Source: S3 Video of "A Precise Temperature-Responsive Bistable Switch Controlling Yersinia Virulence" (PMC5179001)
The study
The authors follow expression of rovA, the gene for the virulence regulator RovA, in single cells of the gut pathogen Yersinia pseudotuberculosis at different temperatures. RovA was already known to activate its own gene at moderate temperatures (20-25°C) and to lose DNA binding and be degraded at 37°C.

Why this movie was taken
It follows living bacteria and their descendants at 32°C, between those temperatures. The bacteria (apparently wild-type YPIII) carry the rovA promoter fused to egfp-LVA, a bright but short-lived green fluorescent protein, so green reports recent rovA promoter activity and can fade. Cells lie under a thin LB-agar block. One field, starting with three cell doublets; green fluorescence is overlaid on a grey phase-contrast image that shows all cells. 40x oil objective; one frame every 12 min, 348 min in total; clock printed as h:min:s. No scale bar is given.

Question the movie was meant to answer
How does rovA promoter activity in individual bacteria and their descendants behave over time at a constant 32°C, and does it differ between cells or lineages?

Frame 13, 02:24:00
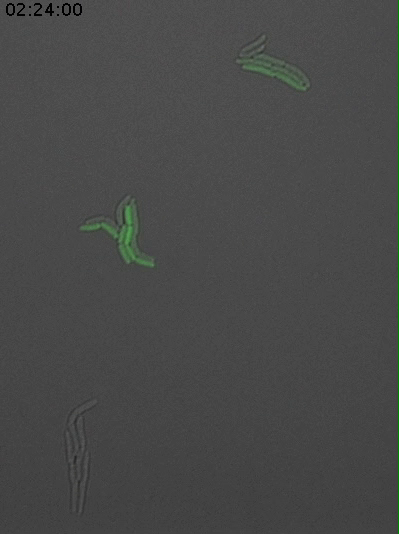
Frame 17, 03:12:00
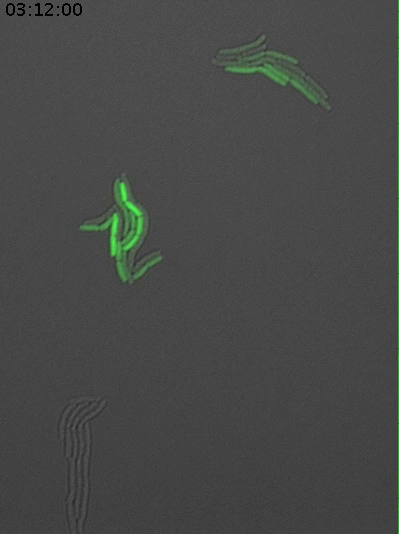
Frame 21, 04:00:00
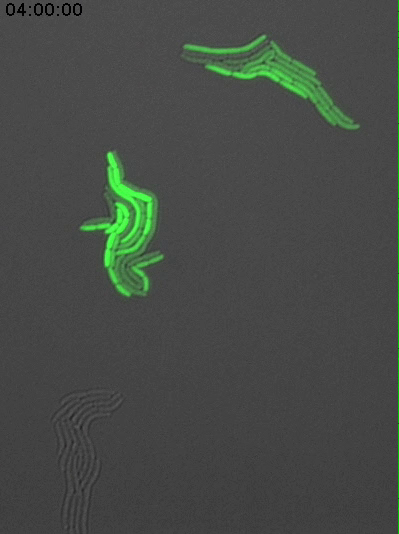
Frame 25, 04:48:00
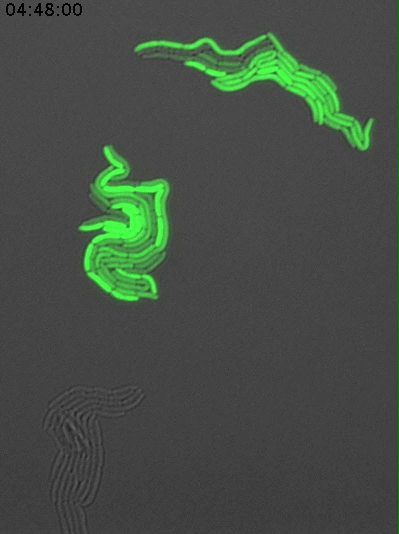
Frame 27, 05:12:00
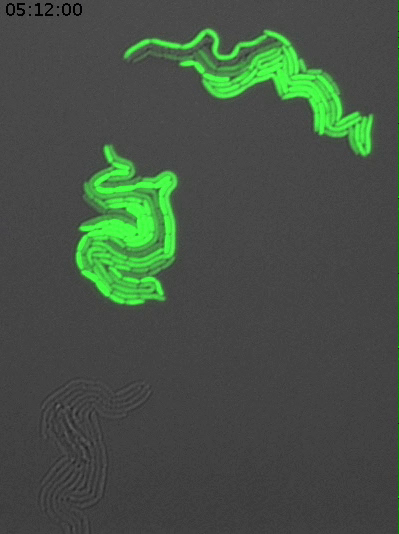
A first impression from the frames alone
Two separate lineages step up rovA promoter activity over the same window, while a third does not. Both EGFP-LVA-positive microcolonies rise strongly from about 2:48 to 4:48 and keep elongating. Their histories differ: the middle group had an ON branch since 0:48, and the upper group was weak until about 2:24. Purely independent feedback switching would not be expected to line up in time. The inference is a shared cue (nutrient shift, oxygen under the agar, slow temperature drift, accumulated blue-light exposure) that raises the chance of activation on top of inherited state. The lowest lineage shows no detectable reporter throughout, so the cue is not sufficient there. Some relatives also dim or stay dim during the rise, which argues against a simple display-gain change.

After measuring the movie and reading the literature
Two bacterial colonies brighten together, cause unproven
In one film, four of five measured green branches in two separate bacterial colonies began to brighten steeply within about 12 minutes of each other although they had first lit up at very different times, while a third colony stayed dark; whether a shared cue, chance or a change in the imaging did this cannot be decided.

The tests that would identify a cause, a constant reference fluorophore, a temperature log and many fields, do not exist for this movie. What follows separates timing, which can be measured, from cause, which cannot.

Yersinia pseudotuberculosis at 32 C can hold RovA, an activator of its own gene, either high or low. In this film two of three separate colonies brighten strongly between 2:48 and 4:48 (6.5-fold and 3.4-fold in mean green) and one of three stays below detection while growing. The dark colony may be OFF or lack a working reporter plasmid.

First activation is not synchronous. Five measured branches reach 30 units between 48 and 204 min, and the middle colony runs about 30-40 min ahead of the upper one through most of the rise. One upper branch fades while its relatives brighten. This fits the paper's account of spontaneous switching that takes 2-3 h on average.

The later steep rise is better aligned than I first judged. Four of the five branches bend upwards at 174-186 min, despite very different earlier histories; the fifth, the middle core, bends at 132 min. Chance would give such a cluster about 3% of the time under a simple uniform assumption, but I chose the boxes by eye and related branches are not independent. No colony from another movie matches an S3 colony as closely as the S3 pair match each other (0 of 10 at 0.80 or more), yet within-movie correlation overall does not significantly exceed between-movie (p 0.16).

Other fields do not share the timing. In S2 three late-rising colonies bend at 126-156 min and all four later fall, when S3 still rises; S1 has one colony and cannot test synchrony. So any cue would be specific to a field, not a fixed time after plating.

Imaging could contribute. There is a jump at frame 18, three branches rise by similar factors, and dim pixels emerge together. A brighter lamp cannot by itself make the faintest branch catch up with brighter ones, nor leave the third colony dark, but a partial effect remains possible.

I therefore put independent switching with chance overlap at 45%, a shared biological cue acting on permissive lineages at 30%, and an imaging contribution to the alignment at 20%. Growth phase is known to affect RovA, but S2 slows while its green falls. The movie raises the reader's question without answering it. Filming many fields with the existing rho-promoter fusion alongside would be decisive (inference).

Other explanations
1. Shared biological cue on top of inherited state (the reader's idea); about 30%. For: the clustered bends in S3, the clustered bends and joint fall in S2; growth slows in S3 (M 0.92 to 0.49/h, L 1.00 to 0.37/h, U only 0.59 to 0.55/h); growth phase and medium affect rovA. Against: S2 also slows but its green falls; first onsets scatter; L does not respond. Which cue (nutrient, oxygen, temperature, light) is untested.

2. Imaging change (lamp, exposure, focus, black level) producing part of the alignment; about 20%. For: one-frame jump at frame 18; M arm, M hook and U strip all rise about 2.0-2.35-fold from 168 to 216 min and dim pixels in U emerge together at frame 18. Against as sole cause: U upper-left goes 5 to 55 while U strip goes 34 to 80 and M hook 32 to 72, so the gap narrows, which a brighter lamp or lower black level cannot do; L stays dark; red and green background fall slightly. No constant reference fluorophore, so a partial contribution cannot be excluded.

3. Glow from bright neighbours into dim cells; under 5% as main cause, but it contaminates the dim-sibling values.

4. For L only: loss of a working reporter instead of OFF. The fusion is on plasmid pKH70, selected with carbenicillin. Not excluded.

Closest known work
Nearest: PMC5179001 (opened, source): same movie, reporter and switching time. Left over: whether separate microcolonies accelerate together, which it does not discuss in passages read.
PMC2676509 (opened by keyword): rovA transcription varies with growth phase and medium, RovA more stable in stationary phase; bulk cultures, so a plausible route for a shared cue but no microcolonies.
PMC3523269 (opened by keyword): RovA expression optimal in stationary phase at 25 C with low RovM; bulk.
PMC5428675 (opened by keyword): RovM high in minimal medium and maximal post-exponentially; it represses rovA, so simple depletion could predict the opposite of S3.
PMC10359894 (opened by keyword): E. coli mar promoter in linear microcolonies, sub-lineages alike within and different between; inherited state, different gene, inducer present.
PMC4138020, PMC12456302: seen as search abstracts only.

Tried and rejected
Missing tests first: no constitutive fluorophore, temperature log, perfusion or many-field data, so cause cannot be tested here. Single-cell tracking was not done; five boxes placed by eye were used.
Tests run: label permutation of within- against between-movie correlation, p 0.16, not significant; branch bends, partly against chance overlap; dim-sibling test for gain, ambiguous because dim pixels also rose. S2 frame-level correlations scatter from -0.35 to 0.74 in 6 pairs, so they give no consistent common mode.
Rejected: display gain as sole cause; a fixed clock time after plating shared by all movies; growth slowdown as a simple driver (weakened, not excluded). Withdrawn from my first draft: that a persistent dim U strand excludes gain, since dim pixels there also brighten, and that alignment is ordinary across movies, since no S3 cross-movie pair matched 0.80. Colony-size trigger not fitted.

